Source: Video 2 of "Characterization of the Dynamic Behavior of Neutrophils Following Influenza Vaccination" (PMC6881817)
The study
The authors inject UV-inactivated influenza virus (UV-PR8) into the mouse footpad and use intravital two-photon microscopy, with other methods, to study how neutrophils reach the draining popliteal lymph node and how they behave there.

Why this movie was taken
It examines the lymphatic route, at the injection site rather than in the lymph node. The animal is a living LysM-GFP mouse given the vaccine; green cells are read by the authors as neutrophils. Red is the draining lymphatic vessel, labelled by subcutaneous Rhodamine B-dextran injected with the labelled virus; white is the far-red (DiD) labelled UV-PR8; blue is collagen by second harmonic generation. Where red and white overlap, the vessel looks pinkish. Single panel, a view of a 3D volume over time. The printed clock runs from 0:00:00 to 3:58:00 (h:min:s), about 1 min per distinct frame; the paper describes the period as the first 4 h after vaccination. Scale bar 100 µm.

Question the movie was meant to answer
Are neutrophils found in the tissue and inside the draining lymphatic vessel after vaccination, and does their number or position change over time?

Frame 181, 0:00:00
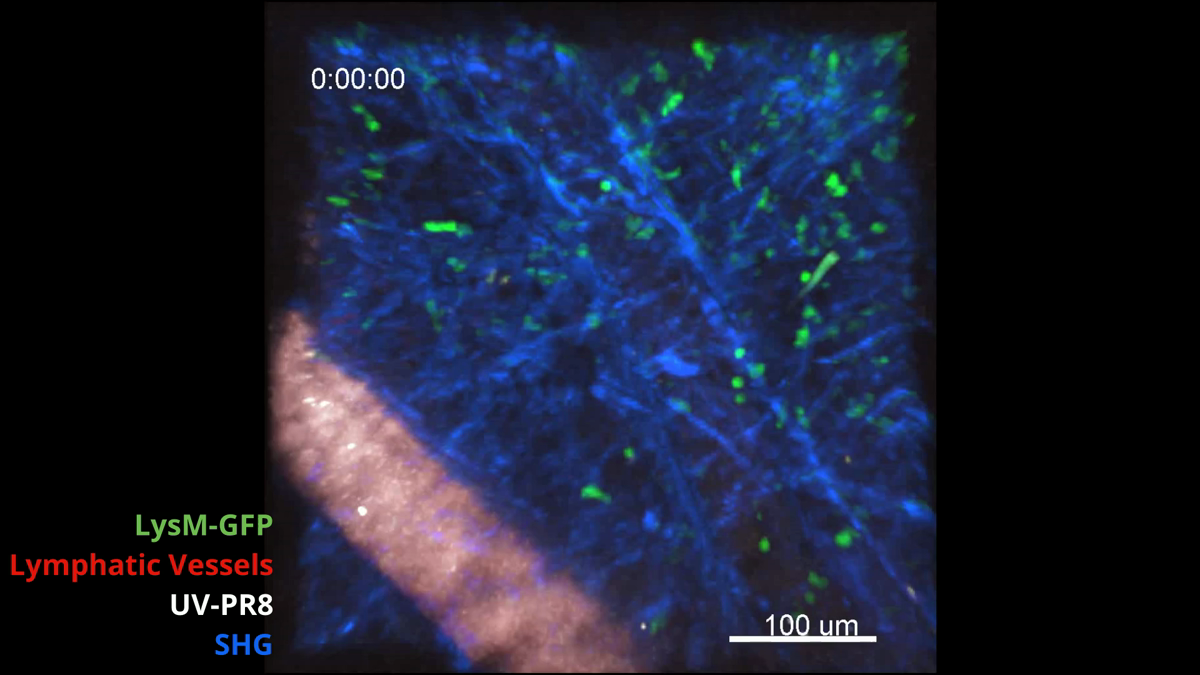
The skin's drainage route is already open and carrying vaccine. A lymphatic about 75 µm wide is filled with rhodamine-dextran and DiD-labelled UV-PR8 together, so injected fluid and virus have entered it by the first frame. Lymphatics normally take up interstitial fluid, macromolecules and particles through loose endothelial junctions, and collecting vessels pass this lymph toward the node, here the popliteal. The brightest virus spots in the vessel are probably aggregates, or virus bound to or inside cells; the diffuse signal suggests finer particles or free dye.

Around the vessel lies a collagen-rich interstitium, the matrix that a neutrophil leaving the blood must cross to reach the lymphatic. A second channel, about 50 µm wide and branched, runs along the thick collagen bundle and carries only a faint trace of tracer. It could be a blood vessel receiving recirculated dye, or another lymphatic. Many LysM-GFP cells are already in the tissue, mostly far from the filled lymphatic, with few beside it and none clearly inside. Some are elongated; several rounded ones line up along this fainter channel. The authors read LysM-GFP cells as neutrophils, though the reporter also marks monocytes and macrophages, and some may be residents.

The experiment asks whether inactivated virus, which cannot replicate, draws neutrophils through this tissue and into lymph over four hours. One frame cannot show who is migrating, and the bright lumen could hide dim cells.

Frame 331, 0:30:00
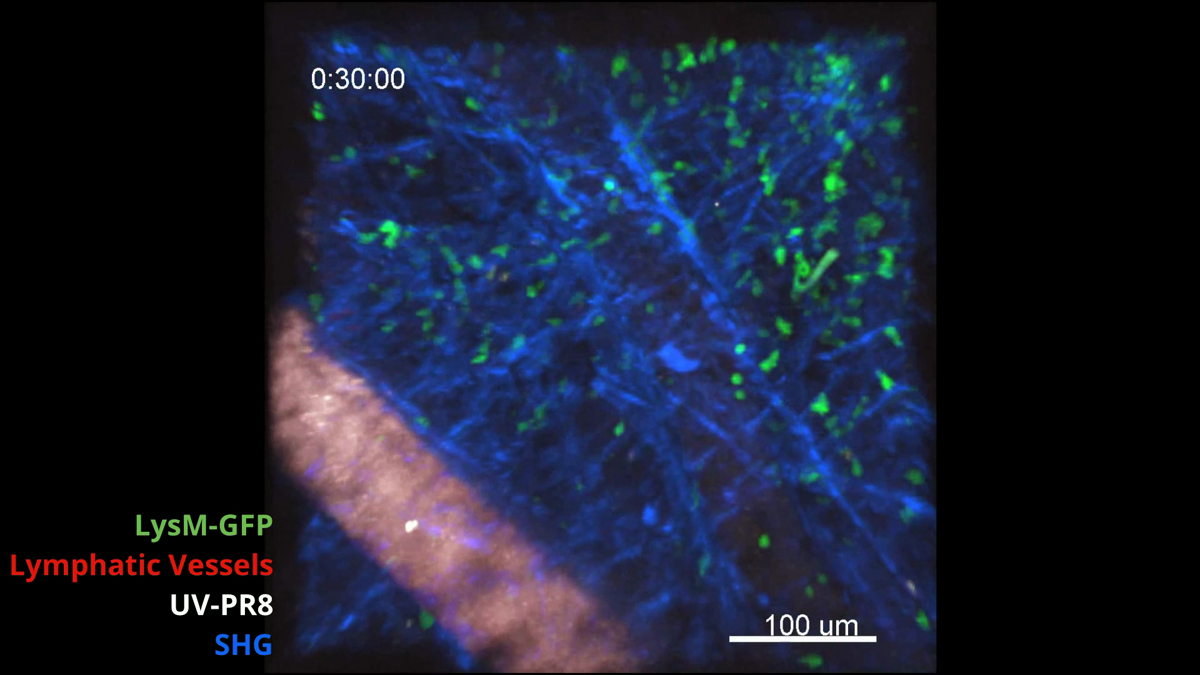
LysM-GFP cells are now actively patrolling the matrix, and bright ones become modestly more numerous on the side far from the lymphatic, by about a fifth to a third at 25-30 min. Most cells change place and shape within about five minutes, as expected of amoeboid neutrophils squeezing between collagen fibres. The increase probably reflects recruitment from blood by signals from injected virus or needle injury, although cells entering from outside the imaged volume would look the same.

A few rounded cells stay put throughout, including the short row beside the thick collagen bundle. They lie along the faint second channel, so they may be perivascular residents or cells arrested at its wall rather than recruits on the move. The stiff rod that never moves is probably a hair or other autofluorescent structure, not one of the elongated cells; several mobile cells gather at its end by 25 min.

The lymphatic stays filled. Some of its bright virus spots come and go within a minute, consistent with moving lymph, but others hold one place for ten minutes or more, so part of the virus is probably stuck to the wall or held by cells there. At 19 min a LysM-GFP cell appears well inside the vessel's outline for a single view. A cell swept along in lymph would look like this, but so would one passing above the vessel.

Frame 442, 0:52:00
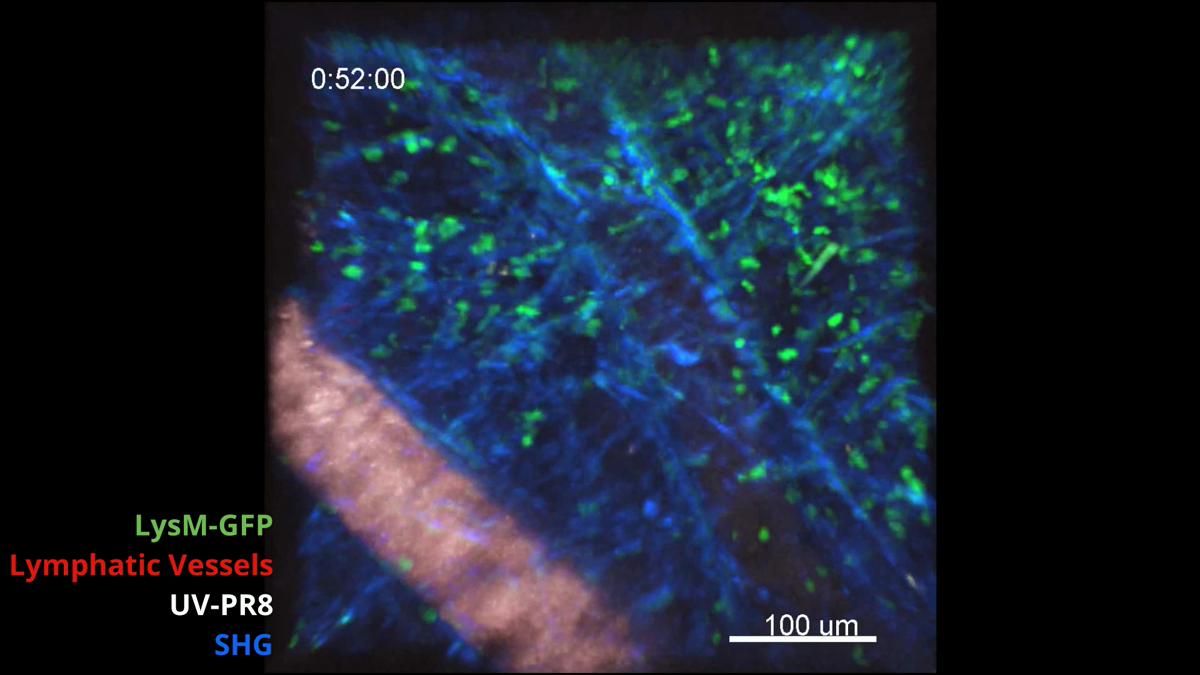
Recruitment has spread: LysM-GFP cells now populate the matrix between the thick collagen bundle and the lymphatic more densely, as well as the far side where they first increased. The rise is gradual and clearest from 48 min. The diffuse GFP haze on the collagen around 50-52 min appears abruptly, so it probably reflects a shift in focus or signal rather than more cells.

On the far side, cells have begun to cluster. A loose group forms by about 41 min, a few cell lengths from the stiff rod, and persists to 52 min while its outline and neighbours keep changing. This resembles early swarming, in which neutrophils in other injured tissues release LTB4 and chemokines that attract more neutrophils. Here the trigger is unknown; dying cells, trapped virus or needle damage are candidates, and cells stacked in depth could exaggerate the grouping.

The lymphatic stays filled. The large virus spot seen at 30 min is still in the same place at 31 min and gone by 32 min, so it was probably held at the wall or by a cell before lymph carried it off or it left the imaged volume. A few GFP cells lie at the vessel's margin, with no clear entry.

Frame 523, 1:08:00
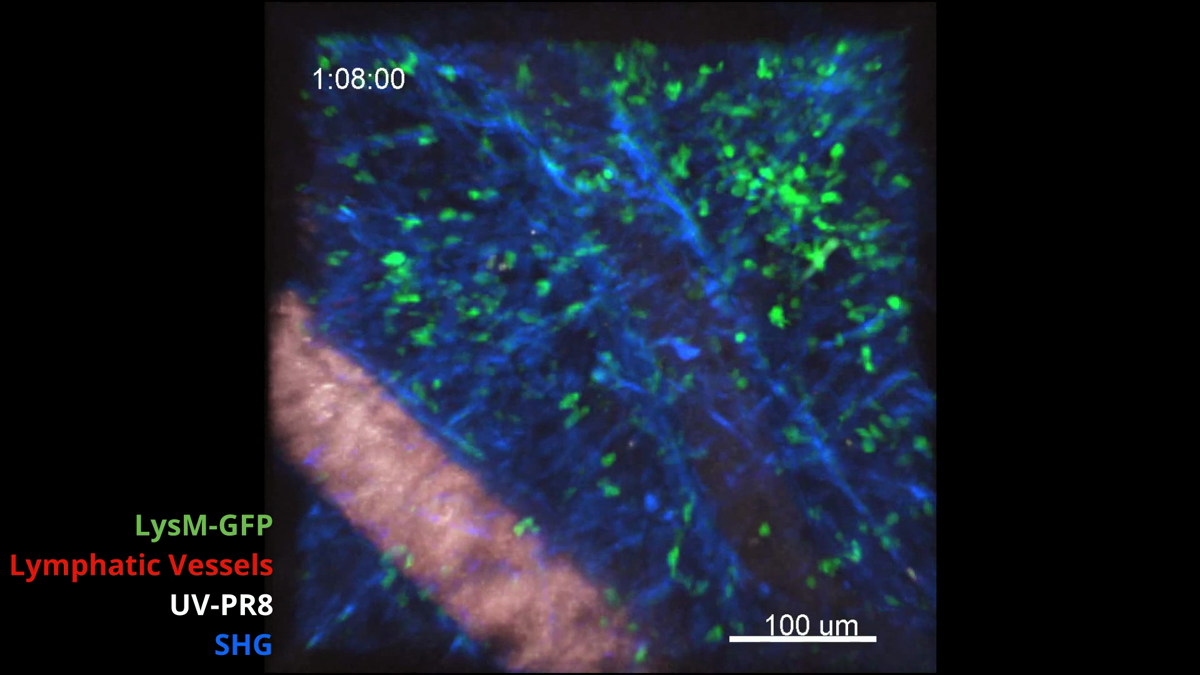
The far-side LysM-GFP cells are now swarming, but the swarm is unstable. The group seen at 52-54 min loosens by about 57-60 min, with cells spread singly through the same patch. It then gathers into a denser, larger cluster at 1:03-1:05, and by 1:08 it opens again and extends toward the stiff rod, with several cells massed on the rod's end. Reassembly within about three minutes suggests cells already nearby converged, probably along LTB4 or chemokine gradients, rather than a burst of new arrivals from blood. Neutrophil swarms elsewhere grow by such relays and shrink when signals fade or receptors desensitise. The renewed gathering near the rod hints that this structure or damage around it is a local cue, although the cause remains unproven.

Toward the lymphatic, cells keep moving without comparable clustering. At 1:08 a few lie at or over both vessel margins, but overlap in depth leaves entry unproven. The vessel remains filled with dextran and virus.

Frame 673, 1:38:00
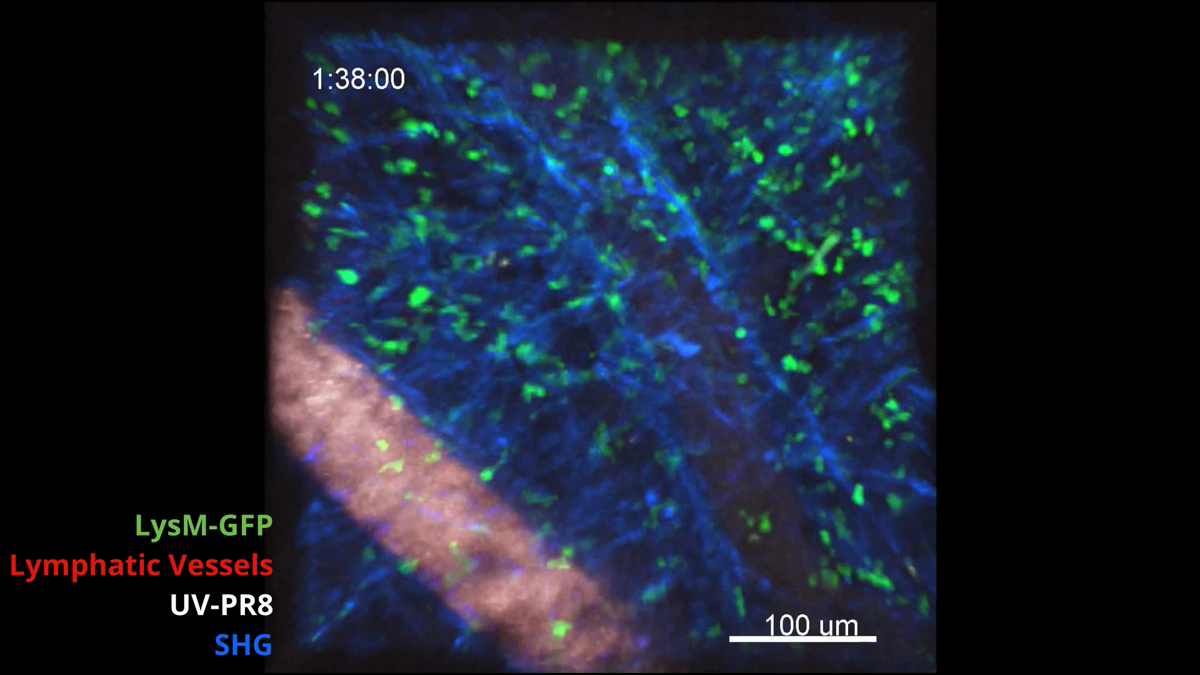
LysM-GFP cells have begun to associate with the lymphatic in numbers. Only about three overlie the vessel in a typical view until 1:18; from about 1:20 roughly eight are spread along it in every view, and by 1:38 some lie well inside its outline rather than only at its edges. Their positions and shapes change between views, so they are probably crawling on or within the wall, or have entered the lumen; depth overlap still prevents a firm choice. In inflamed mouse muscle neutrophils entered lymphatics through CCR7 and then crawled using ICAM-1 and MAC-1 [PMC5347029], whereas leaving infected skin required CXCR4 and CD11b but not CCR7 [PMC4479041]. This movie does not test those signals.

Meanwhile the far-side swarm, still compact at 1:13-1:18, has dispersed by 1:23 and does not re-form as densely, although cells keep gathering around the rod. Its attractant signal has probably faded. The first cells at the vessel appear while the swarm still holds, nearly 300 µm away, so they more likely came from nearby matrix than from its breakup.

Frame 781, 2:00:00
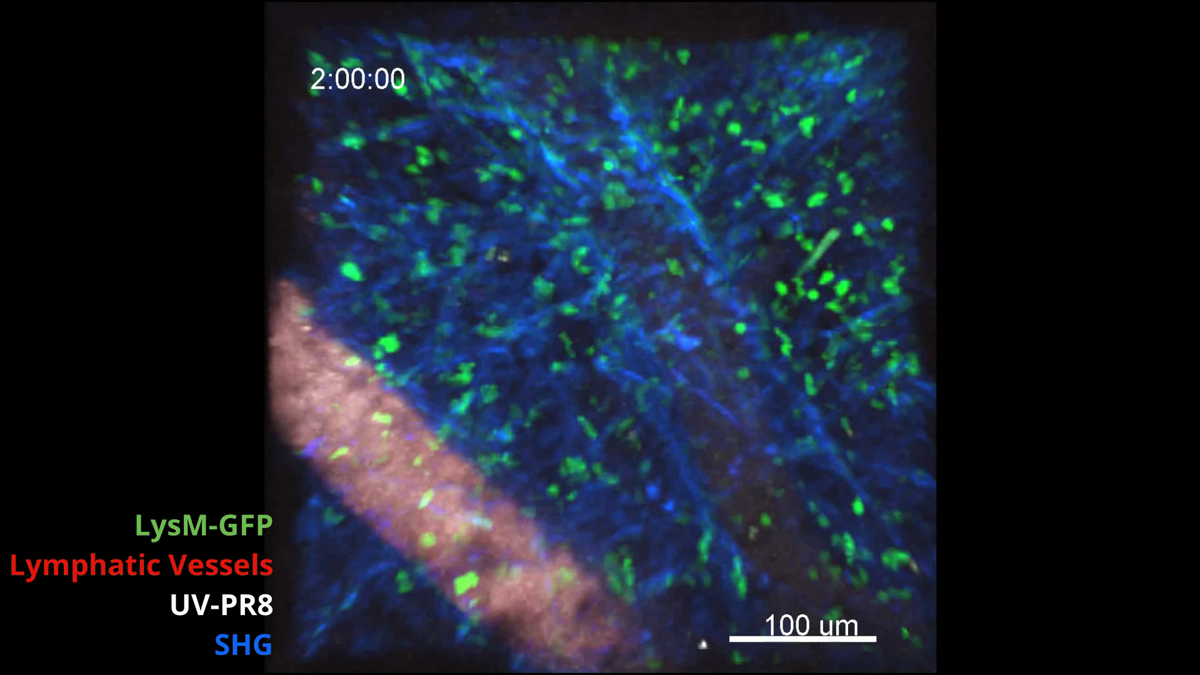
LysM-GFP cells now keep up a steady presence at the lymphatic, so the association that began around 1:20 is not a passing visit. Their number over the vessel rises from about nine per view near 1:38 to about a dozen by 2:00, many well inside its outline. Their arrangement changes between views, consistent with continuing turnover: some cells probably arrive from nearby matrix as others crawl on or are carried away. Many can be matched to a cell only a few micrometres away one minute later, so much of this population is crawling or adherent rather than drifting freely in lymph. Minute-scale sampling would miss cells swept along, and depth overlap still leaves lumen entry likely but unproven.

Across the far matrix, cells remain numerous and motile, but their attraction is now brief and local. A small group gathers at 1:45 and loosens by 1:49; others leave the rod's shaft but linger near its lower end at 2:00. This fits short-lived cues rather than a sustained swarm. A rounded cell beside the collagen bundle still has not moved.

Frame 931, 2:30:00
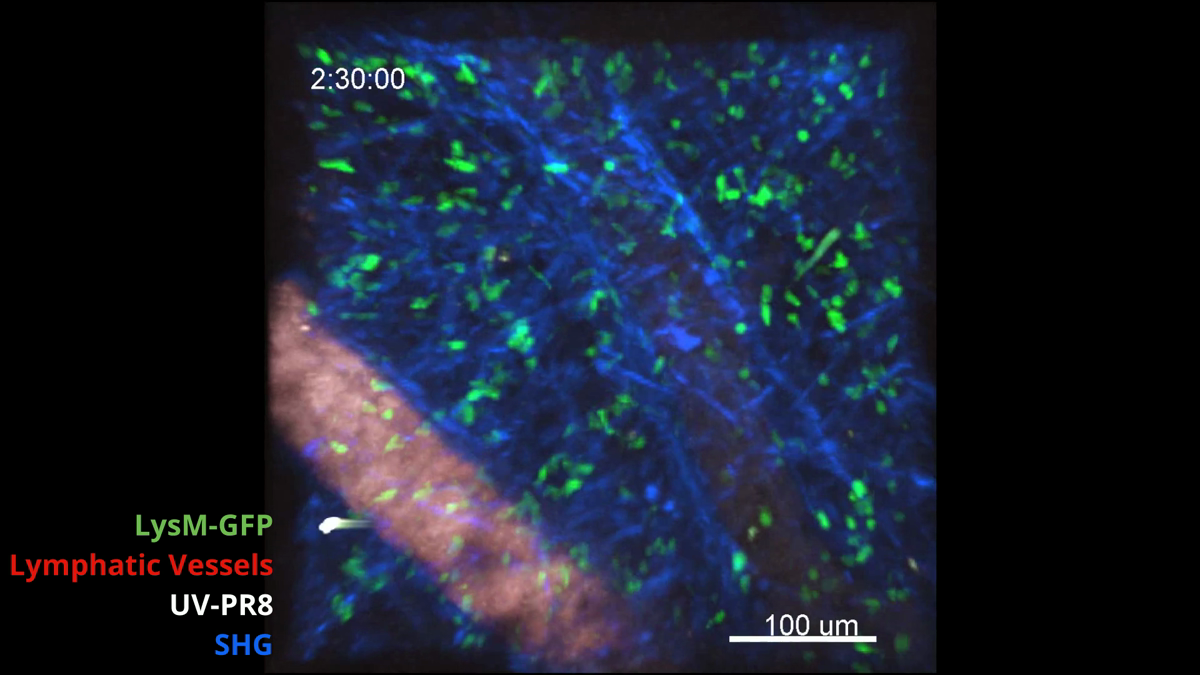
LysM-GFP cells continue to turn over at the lymphatic, and their presence there edges upward. The number over the vessel fluctuates, but by 2:20-2:30 about fifteen lie along it, many small and well inside its outline, against about a dozen at 2:00. Their positions differ at five-minute intervals, so this is an exchanging population rather than a fixed set of adherent cells. Continued traffic from the surrounding matrix would explain it, though overlap in depth still hides whether they are in the lumen or on the wall.

On the far side, brief local gathering continues and shifts site. Cells below the rod spread out by 2:10, while a new group above it condenses at 2:20 and by 2:30 has split into two looser clusters. Moving foci again suggest short-lived cues. Nearer the lymphatic, several cells form a ring by 2:29-2:30, perhaps around an unlabelled structure.

A very bright object outside the vessel appears abruptly at 2:30 with a streak trailing from it. It saturates every channel, so it could be a virus aggregate or debris and its label cannot be read.

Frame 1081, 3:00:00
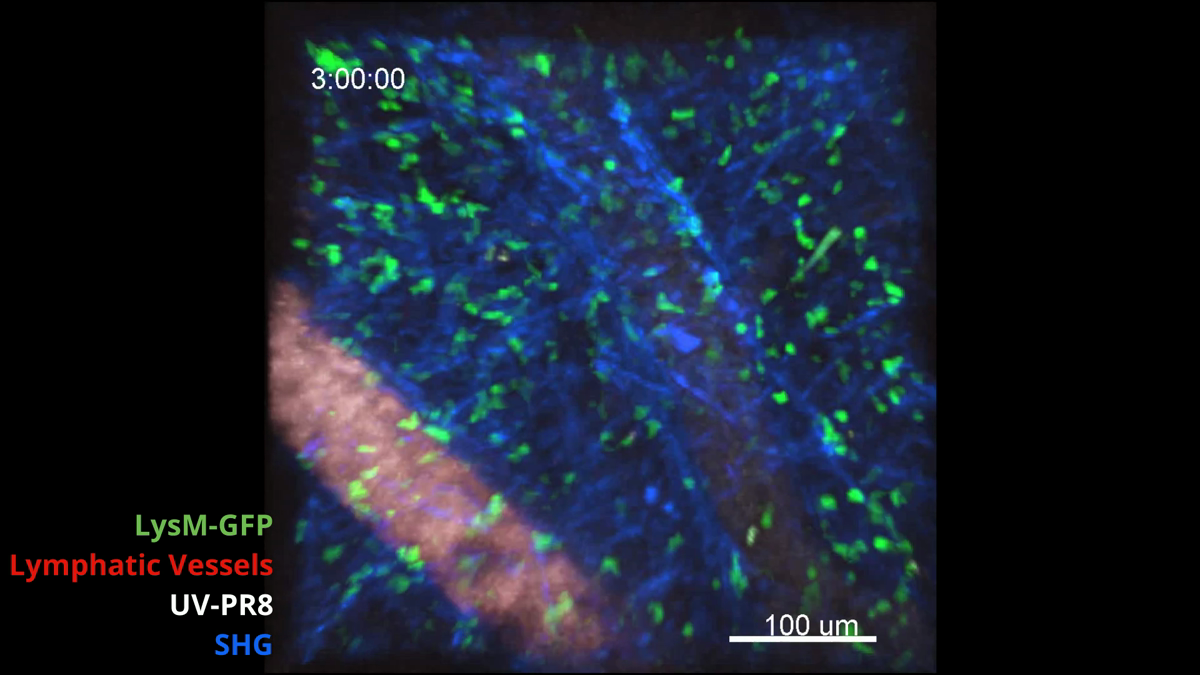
LysM-GFP cells keep exchanging at the lymphatic, but their number is steady through this half hour. About seventeen overlie the vessel in a typical view, in new positions at each five-minute comparison, so arrivals and departures are probably near balance. At 3:00 several look larger and brighter, and some straddle the margin facing the matrix, while one end of the visible vessel is nearly empty. This may be cells gathering at or crossing the wall, but no single cell can be followed inward here, and cells lying above the vessel would also look brighter.

Brief clustering now occurs on the lymphatic's side of the collagen bundle. Cells draw together about 110 µm from the vessel at 2:40, pack most tightly at 2:45-2:50, split by 2:55 and partly regroup at 3:00. A small, fixed pale deposit lies about 40-50 µm from the group, but whether it attracts them is unknown. The far-side group above the rod and the ring have broken up.

The very bright object of 2:30 has moved slightly by 2:31 and is gone by 2:32, so it was probably passing debris rather than a lasting virus deposit.

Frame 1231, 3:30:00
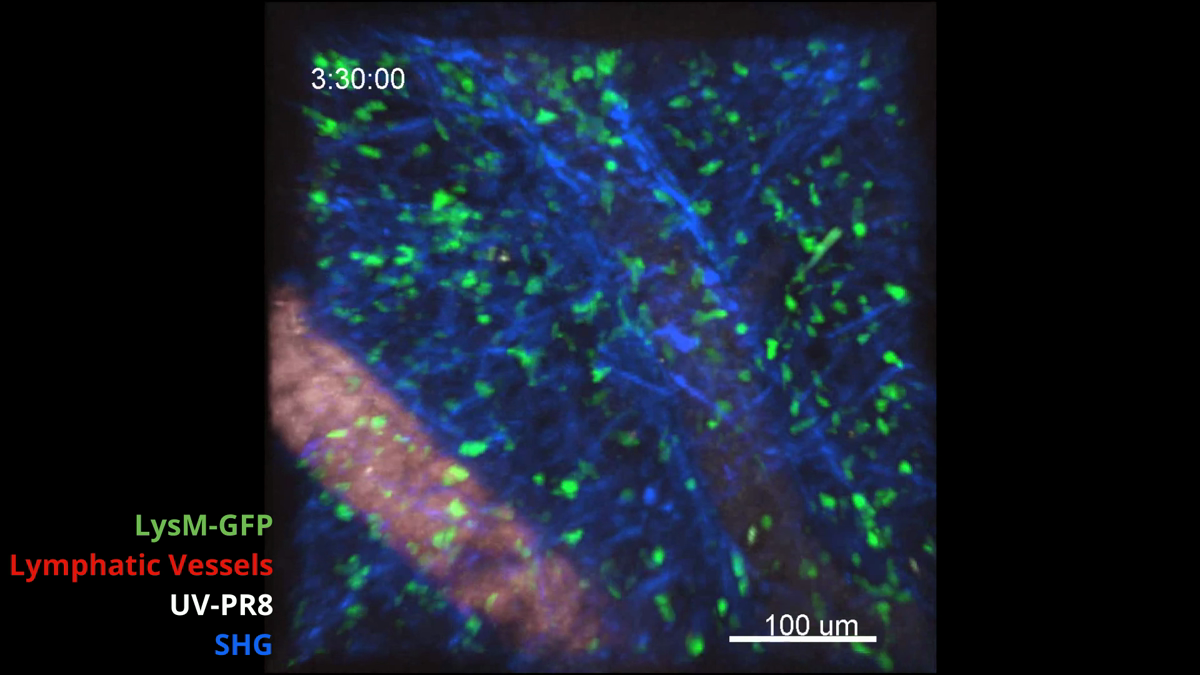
LysM-GFP cells move both inward and back at the lymphatic's edge. One bright cell straddling the margin that faces the matrix at 3:08 slides about 20 µm into the vessel's outline by 3:11, then turns back and straddles the margin again by 3:14-3:15. Two neighbours shift inward from the same stretch from 3:06 and stay within the outline. At roughly 7 µm/min this is crawling, not transport in lymph. Neutrophils in mouse muscle take about 4.5 min to cross lymphatic endothelium and then crawl along it at 4-6 µm/min [PMC5347029], so entry is plausible. The prompt return, however, fits wandering over or along the wall at least as well. About eighteen or nineteen cells now overlie the vessel, slightly more than half an hour ago. One end of the vessel stays sparsely occupied, so contact is probably favoured at particular stretches.

In the matrix between vessel and bundle, cells scattered until 3:15 draw together from 3:20 and pack into a compact group by 3:25-3:30. It forms on almost the same patch as the group of 2:45-2:50. The fixed pale deposit lies about 40 µm to one side, so the local cue may be in that patch rather than the deposit itself.

